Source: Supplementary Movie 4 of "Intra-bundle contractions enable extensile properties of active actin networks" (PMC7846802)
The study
The authors rebuild a minimal, cell-free actin cortex on a fluid supported lipid bilayer and test how the motor non-muscle myosin II (NMMII) affects the architecture and growth of the network. His-tagged human VASP, bound to Ni-NTA lipids, tethers, elongates and bundles actin filaments. The actin is from rabbit muscle and the NMMII from human platelets.

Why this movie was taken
In most of the experiments only actin is fluorescent, so here a fraction (20%) of the NMMII is also labelled to show where the motor is. Actin (10% labelled with Atto 488) is magenta/purple; NMMII (Atto 647N) is cyan. The standard mix is 500 nM actin, 200 nM NMMII, ATP and 0.4% methylcellulose, with actin still polymerizing. Single panel, two-colour TIRF microscopy, one frame every 10 s; the printed clock (min:s) runs from 00:00 to 13:20. Whether 00:00 is the start of polymerization is not stated; a network is already visible then. Scale bar 5 µm.

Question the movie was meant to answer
Where is NMMII relative to the actin network, does it move, and how does the actin around it change over time, if at all?

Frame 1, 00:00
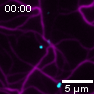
This is a minimal actin cortex assembled on a fluid lipid bilayer. His-tagged VASP, a tetramer held by Ni-NTA lipids, binds actin filaments, speeds barbed-end elongation and bundles them (PMC10340426). Because its lipid anchors can diffuse, bundles can slide, merge and be rearranged, while methylcellulose crowds them toward the membrane. NMMII is known to assemble into bipolar filaments about 300 nm long, with motor heads at both ends (PMC5829915); using ATP, these can crosslink actin and pull bundles together or slide them. Actin is still polymerizing, so motor activity and growth can reshape the network together, and the experiment asks how they do so around individual NMMII assemblies.

At 00:00 actin has already formed an open web of curved bundles. Signal differs between them, probably reflecting filament number, and several converge on a central junction. NMMII is sparse and punctate: a weak patch overlaps the bundle entering that junction, a compact bright spot sits about 1.5 µm from it in an actin-poor gap, an elongated bright one lies near the end of another bundle, and a very faint one lies in a poorly filled area near the top of the field. The bright spots are probably clusters of motor filaments, although unlabelled motor may be elsewhere. The motor in the gap could be holding actin filaments too faint to see, or be stuck to the bilayer; one frame cannot show which, nor whether any motor is pulling.

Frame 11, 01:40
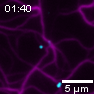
Actin polymerizes visibly while the established web holds. Left of the gap, a short thin strand lengthens from above, its tip advancing about 1.5 µm in 40 s until it meets the bundle on the far side at about 00:40. That is roughly 40 nm/s, or some 14 subunits per second, a believable rate for a VASP-assisted barbed end; a pre-existing filament settling progressively onto the membrane is less likely. The strand then stays joined to that bundle, as VASP capture would produce.

The thick bundles keep their courses and junctions, so motor binding is not producing obvious contraction; VASP crosslinks and many membrane tethers probably resist sliding. At the junction, the arm nearest the gap's NMMII bends a little more sharply. Its apparent thinning, and the fading of fine strands below, coincide with softer focus from about 01:10 and need not mean actin loss.

The weak NMMII patch creeps about 0.2 µm along its bundle toward the junction, while the two bright clusters hold still, so the patch is really shifting, though only at about 2 nm/s. In 0.5% methylcellulose, single NM2-A filaments walk near 130 nm/s (PMC5829915), so this motor is not walking freely. The gap spot's dimming probably reflects focus or bleaching rather than motor release. Its immobility fits anchoring, but still does not distinguish actin from bilayer.

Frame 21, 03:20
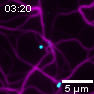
The actin junction remodels locally while the surrounding network holds. Just below the main NMMII patch, the descending bundle shifts about a quarter of a micrometre toward the gap and straightens. The bent arm beside it then meets it, closing a small actin loop between 03:00 and 03:20. NMMII crosslinking the two and pulling them together would fit, but VASP zippering could do the same.

New NMMII binds just before this. A second spot, absent in the sharply focused first minute, sits on the descending bundle from 01:50. It brightens about threefold at 02:40–03:00, then falls back by 03:20 as the loop closes, so extra motor probably bound there briefly. The spot moves with the bundle, about 0.3 µm farther from the main patch's starting point, and may be carried by actin. A still fainter spot flickers at one fixed place on the thick bundle beyond the lower-left crossing, bound but not travelling.

The main patch creeps another 0.2 µm toward the junction, while the two bright clusters stay put.

Farther away, the bundle that the growing strand met thickens from the contact point onward between 02:00 and 02:40, as if new filaments continue along it as a track. Growth is therefore not confined to visible motor. The fine strands below the junction return quickly with focus, so their earlier fading was mostly optical.

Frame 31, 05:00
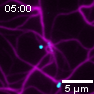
The actin junction keeps compacting around its NMMII while the wider network holds. The small loop beside the motor rounds up and tightens, and actin signal thickens around it. Below it, the descending bundle draws toward the gap, then splays into two thinner strands: one now leaves close to the loop and joins the curved branch, while the other continues straight down. The branch's outer corner retracts as this happens. Filaments that shared one bundle are therefore being pulled or re-zippered along different paths, which local motor tension could drive against VASP crosslinks, though VASP bundling alone is not excluded.

NMMII on the junction becomes a more continuous short chain along the actin. The lower spot shifts only about 0.2 µm sideways, with its bundle, strengthening the idea that it is carried. The fuller chain could reflect recruitment or closer packing.

The bundle entering from upper left also straightens into the junction, as inward tension would produce. The two bright NMMII clusters do not move; the one in the gap still has no obvious effect on nearby bundles.

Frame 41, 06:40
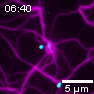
Actin continues to condense around the NMMII on the junction. The small loop partly fills in and its rim thickens, more than the brightening of bundles elsewhere, so focus alone is unlikely to explain it. Motor-driven reeling-in, VASP bundling and continuing polymerization could all contribute.

The splayed strands below re-sort: the one leaving the loop swings away from the descending bundle, meeting the curved branch about 1 µm farther along by 06:40. The descending bundle thickens and again gives rise to that branch directly. Such sliding and re-zippering shows that these crosslinks are remodelled, not permanent.

The main NMMII patch gains roughly half in labelled signal while the lower spot stays weak, so motor is accumulating at the upper end of the chain as actin does. Recruitment from solution or filament stacking would both fit. The patch also creeps about 0.15 µm deeper into the condensing actin. At 06:00 a separate NMMII spot appears beside the lower-left crossing, about half a micrometre off the nearest bundle, for a single frame: a motor passing through or binding for less than 20 s, so mobile motor can go unseen between frames.

A slack side strand beside the upper-left bundle bows out toward the gap's NMMII and becomes clearer. This suggests growth or released tension there, not uniform inward pulling. The two bright clusters remain fixed.

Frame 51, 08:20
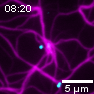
Actin around the junctional NMMII closes into one compact mass, continuing the condensation that has been building since 05:00. The remaining dark interior of the small loop is largely gone by 08:20, the dense area grows from about 3 to just over 4 µm², and the strongest gain lies upward, where the two upper bundles meet. Bundles farther out brighten much less and keep their courses, so actin is accumulating locally. The incoming bundles are not visibly shortening, so new polymerization and VASP bundling may contribute as much as NMMII pulling filaments in.

NMMII remains embedded in the mass, with a weak lower spot. Its signal has levelled off after the earlier rise, and the main patch creeps only about 0.1 µm, the slowest it has been. Actin density keeps growing beside a motor patch that is neither growing much nor leaving, as expected if it acts as a lasting crosslinker.

Below, the descending bundle straightens, consistent with tension. At upper left, the thin arc and its bundle partly separate, so their merging point moves toward the junction, probably by unzippering. The two bright NMMII clusters stay fixed without comparable actin build-up.

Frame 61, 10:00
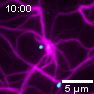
Actin keeps packing into the NMMII-bearing junction, with growth inside the mass now strongest in its lower half. What remained of the loop's interior fills in. The bundles feeding the junction hold their courses and also gain actin, though less than the mass, so the whole network is still polymerizing. Without visible shortening of these bundles, local growth and VASP bundling remain as plausible as motor-driven reeling-in.

NMMII does not gain signal as actin does; the main patch dims by about a fifth and shifts about 0.2 µm deeper into the mass. The weak lower spot drops sharply after 08:50, leaving at most a faint trace that drifts toward the lower edge. That motor may have bleached, detached or joined the patch, but actin packing in this interval clearly does not require rising labelled motor.

The slack side strand beside the upper-left bundle makes the largest gain of all, and its once-faint lower end now joins the mass clearly, forming a small new loop. Growth followed by VASP capture would fit. It passes close to the gap's NMMII without visibly capturing it; both bright clusters stay fixed.

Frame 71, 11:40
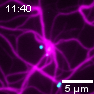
A new NMMII assembly joins the actin mass. At 10:50 only a trace of motor, near the detection limit, marks its lower edge; by 11:00 a compact spot there is more than ten times brighter. So large a jump within 10 s fits an NMMII filament landing from solution and binding actin, possibly at or beside the remains of the earlier lower spot, better than one walking out of the main patch, whose path would have to fit between two frames. Motor recruitment therefore continues late, after most of the condensation.

The new spot does not stay where it lands. It slides about 0.3 µm sideways toward the gap by 11:40, from near the middle of the mass's lower edge to the root of the bundle leaving toward the lower left. That is about 8 nm/s, far below free NM2-A walking in methylcellulose (PMC5829915), so it either moves under load or rides on filaments sliding inside the mass.

The main patch also speeds up, moving about 0.35 µm downward through the mass and turning as it goes, while the bundles feeding the mass from above do not shift. NMMII is therefore moving relative to the resolvable network, by stepping, by internal actin sliding, or both.

The mass broadens on both flanks. Outside, bundles keep their courses without visible shortening. Faint strands right of the junction lengthen and become clearer, probably through continuing polymerization. Both bright NMMII clusters remain fixed.

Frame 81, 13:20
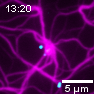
Both junctional NMMII assemblies keep moving, and the actin mass is still being rearranged around them. The main patch ends about 0.3 µm lower and nearer the gap. The late-arriving spot drifts another 0.4 µm toward the gap in small steps, about 0.7 µm since it landed. The mass's flank fills in on that side, but the outer root of the lower-left bundle shifts by only about 0.1 µm. The motor therefore outruns the actin that can be resolved; slow stepping under load, or riding on filaments that slide within the bundled mass, would both fit. Its signal falls by about a quarter, through bleaching or partial loss of motor.

Actin growth also continues. A faint strand extending from the right of the junction crosses the last 0.9 µm or so and joins a neighbouring strand by 12:30, as polymerization followed by VASP capture would produce.

Both bright NMMII clusters hold position, and neither gathers actin. Over the whole movie, the main patch has travelled about 1.4 µm, from the incoming bundle through the junction into the lower part of the mass, while incoming bundles and bright clusters stay in place. Actin condenses around this slowly advancing motor without visible network-wide contraction. That fits a long-lived, loaded crosslinker that also moves, but co-localization alone cannot prove it caused the build-up.

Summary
In this minimal cortex, membrane-bound VASP elongates and bundles actin, while NMMII filaments can crosslink and pull bundles. At 00:00 actin already forms an open web, with a weak NMMII patch on the bundle entering one junction and two brighter clusters elsewhere. In the first 40 s a thin strand left of the gap grows about 1.5 µm and joins a bundle, so polymerization is visible directly. By 03:20, just after a second motor spot binds and briefly brightens, two bundles beside the junctional motor meet and enclose a small loop. From about 05:00 the loop tightens and its actin thickens, while strands below splay and re-zipper. By 08:20 the loop has largely closed into a compact mass, which fills and broadens through 13:20. A further NMMII assembly lands at the mass's lower edge at 11:00. Meanwhile the surrounding thick bundles keep their courses, brighten about 1.3- to 2-fold and do not visibly shorten, so there is no network-wide contraction; the mass gains more than fourfold. Actin probably builds up through some mix of motor pulling, VASP bundling and local growth.

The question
Partly answered. NMMII is sparse and punctate: one patch lies on junctional actin throughout, while two bright clusters lie in a gap and near a bundle end. NMMII does move. The junctional patch advances steadily by about 1.4 µm over the movie, from the incoming bundle into the lower part of the mass, fastest after 10:00, while bundles above it stay in place. The late spot slides about 0.7 µm in 140 s, farther than the bundle root beneath it. These speeds, about 1–8 nm/s, are far below the roughly 130 nm/s of single NM2-A filaments in methylcellulose (PMC5829915), so the motors are loaded or ride on sliding actin. The bright clusters stay fixed, and one spot seen in only one frame shows that faster visits can be missed. Around the patch, actin changes from joined bundles (00:00) to a loop (03:20), a thickened ring (06:40) and a dense mass (10:00, 13:20). Location, movement and sequence are clear. Causation is not: there is one such junction, and some NMMII is unlabelled. In a motor-free movie of the same study, bundle junctions also brighten and small loops also form, although one followed there stays open for minutes.

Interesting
1. The two bright NMMII clusters neither move nor gather comparable actin, unlike the weaker junctional patch. They may be inactive aggregates, stuck to the bilayer, or lacking suitable filaments. The difference is clear; its cause is uncertain. FRAP, and watching whether they stay after gelsolin severs the actin, would help.

2. Labelled motor and actin rise together at first: the patch's signal roughly doubles between 03:00 and 08:20. It then levels off or falls while actin keeps building, so late growth does not need more labelled motor. A lasting NMMII crosslink may stabilize or capture growing filaments. I am moderately confident that growth contributes, though sliding within bundles would be invisible, bleaching could hide late recruitment, and a saturated display hides late actin changes. Adding differently coloured actin midway, sparse actin speckles to track sliding, and blebbistatin would separate the routes.

3. New faint strands radiate from the mass toward its upper right from about 05:50, and one lengthens until it joins a neighbour by 12:30, making the mass aster-like. It may organize growth outward, or capture filaments grown elsewhere; this is speculative. Single-filament imaging of barbed-end growth, with labelled VASP, would show which.

